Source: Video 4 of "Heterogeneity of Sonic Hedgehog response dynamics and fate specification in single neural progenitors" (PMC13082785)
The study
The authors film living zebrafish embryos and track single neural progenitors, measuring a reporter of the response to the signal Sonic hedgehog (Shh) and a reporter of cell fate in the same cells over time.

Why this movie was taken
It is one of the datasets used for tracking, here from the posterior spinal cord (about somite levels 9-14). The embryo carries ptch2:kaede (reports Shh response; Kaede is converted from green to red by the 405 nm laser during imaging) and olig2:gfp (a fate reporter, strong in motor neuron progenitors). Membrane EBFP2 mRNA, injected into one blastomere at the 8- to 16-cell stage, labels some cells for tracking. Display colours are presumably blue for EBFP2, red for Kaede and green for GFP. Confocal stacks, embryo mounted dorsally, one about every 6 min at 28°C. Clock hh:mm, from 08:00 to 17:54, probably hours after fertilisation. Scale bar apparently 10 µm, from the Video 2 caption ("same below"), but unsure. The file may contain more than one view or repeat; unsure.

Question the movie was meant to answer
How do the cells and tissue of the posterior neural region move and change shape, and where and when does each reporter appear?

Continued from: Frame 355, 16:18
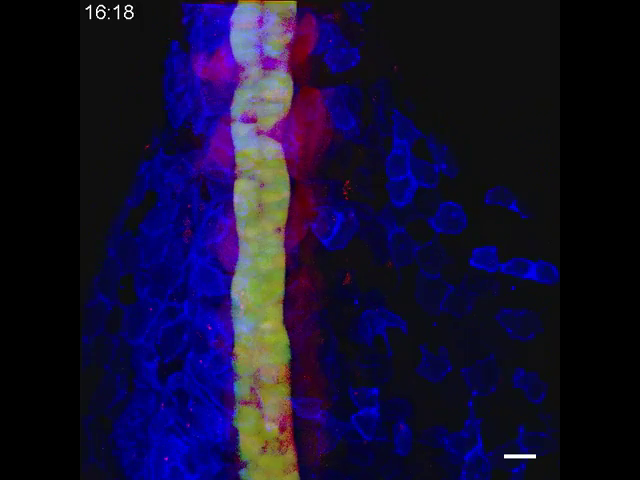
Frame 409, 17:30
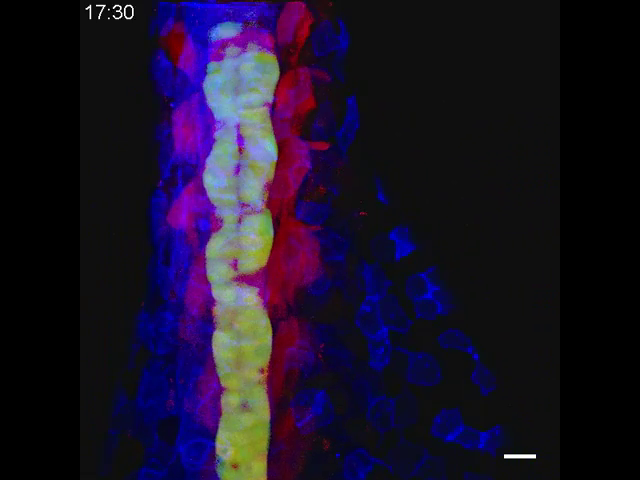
The spinal cord's motor-neuron-lineage cells are separating into left and right halves anteriorly, while the column slides posteriorly almost as a block. From about 16:54, an olig2:gfp-poor midline slit becomes clear there, so the paired arrangement I doubted at 12:24 is returning. The slit still carries Kaede, at about the level of the column beside it or slightly less. It could be floor plate or other responding cells seen between the two sides; a midline space would show Kaede only through blur or overlap in depth. The notch and landmarks around it move about 4.5 bar lengths without spreading apart, so local stretching has stalled.

The Kaede blocks brighten, and from about 16:54 thin Kaede-positive extensions reach laterally near their boundaries. These may be adaxial slow-muscle precursors, which elongate and migrate laterally in zebrafish somites (PMC3486873). Column constrictions lie roughly beside block middles, hinting that somites help shape the tube.

Most sparser-flank cells travel four to five and a half bar lengths, so the shear noted at 16:18 has weakened, and far lateral ones still converge. One trailing process is replaced by a second cell body, linked by a thin bridge through 17:30: a division, or a neighbour entering the plane.

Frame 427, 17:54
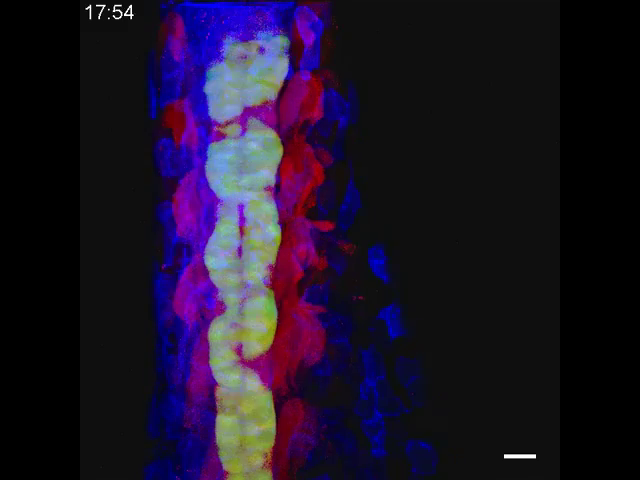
The spinal cord's motor-neuron-lineage column now shows a clearer left-right, lobed organisation, while axial stretching remains stalled. The anterior gap, midline slit and posterior notch all slide back about 2.5 bar lengths with hardly any change in spacing. About half of that comes after 17:48, following a near-pause from 17:42, which suggests whole-embryo drift rather than extension.

An olig2:gfp-poor gap almost crosses the column anteriorly, bridged by small GFP-positive cells. The posterior notch deepens to join a GFP-poor midline patch, leaving one half curled around it. These gaps carry about as much Kaede as the column itself, so the two halves are probably separating over tissue, perhaps floor plate, that responds to Shh without adopting this fate; missing or out-of-plane GFP cells could also explain it.

My 17:30 link between constrictions and block middles holds mainly on the denser flank; opposite, they lie nearer block boundaries, weakening the somite-shaping idea. The clearest lateral Kaede extension persists without obvious lengthening, so slow-muscle migration remains unproven.

The bridged pair's second cell shrinks from view by 17:48, leaving division unresolved.

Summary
In the posterior neural region, the blastoderm first closes over the yolk, then cells converge on the midline and the axis elongates. Shh, probably from the notochord and later also the floor plate, patterns progenitors as they move. From 08:00 to about 09:42, epiboly enclosed the exposed yolk from all sides; through 10:24, deep cells on both flanks kept converging, and neither reporter filled cells beyond one faint Kaede patch from 10:18. By 10:36 diffuse Kaede marked an axial Shh response, and by 11:06 it filled much of the strip.

The first olig2:gfp signal was barely detectable at 11:06 and clear by 11:18–11:36, inside the Kaede domain. It appeared on both sides of the axis (from about 11:42) and, from about 12:18, progressively farther back. Neighbours filled in at different times until a nearly continuous column formed by 13:42. A stretch of the column lengthened by roughly 20% by 15:00 and another stretch by about 10% more by 16:00; the column then mostly slid posteriorly. Kaede-positive blocks beside it, probably adaxial cells of somites, became distinct from 15:36. By 17:54 the motor-neuron-lineage column was lobed, partly split along the midline and interrupted by GFP-poor gaps that still carried Kaede.

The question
The movie answers it partly. Movement is clear at tissue level: the yolk is closed over from all sides by about 09:42, flank cells approach from both sides (10:06), the strip is compact by 12:12, paired GFP-positive sets draw about a third closer between 11:54 and 12:36, and the reporting part is narrower anteriorly at 13:06. Reporter order is also clear: no cell-filling signal at 10:06, axial Kaede by 11:06, sparse olig2:gfp inside it at 12:12, a GFP-rich anterior with mostly Kaede-only tissue behind at 13:06, and a GFP column flanked by Kaede blocks at 17:54. GFP becomes visible about 30–60 min after Kaede.

The movie does not show by eye how response and fate relate within single cells: labelling is mosaic, depth is lost, and drift changes which tissue is in view. Bar size is uncertain; block spacing suggests it is nearer 20 µm than 10. Protein maturation delays both reporters.

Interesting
1. Neighbouring progenitors start the fate report at different times (12:12–13:42), although most lie in Kaede-positive tissue. They could differ in Shh history, in competence or in sorting. I am fairly sure of the stagger, less so of its cause, since depth could contribute. Comparing Kaede histories of tracked neighbours in 3D would test this.

2. The GFP column develops gaps and lobes (15:48–17:54) in which GFP falls away but Kaede stays almost as high as in the column. Cells there may respond without adopting this fate, or stretching may pull motor-neuron-lineage cells apart. The gaps are clear, but missing cells are not proven. Optical cross-sections with floor plate and nuclear markers, and backtracking of gap cells, would help.

3. Lengthening slows: a stretch of column grows by roughly 20% from 13:42 to 15:00, another by about 10% by 16:00, and after 16:18 there is almost none, while flank cells on both sides slide back as far as the column or farther by 16:18. Tissues may shear past each other and share forces. I am moderately sure, because drift and layer differences confuse this. Tracking all nuclei, with laser cuts between column and flank, would test it.

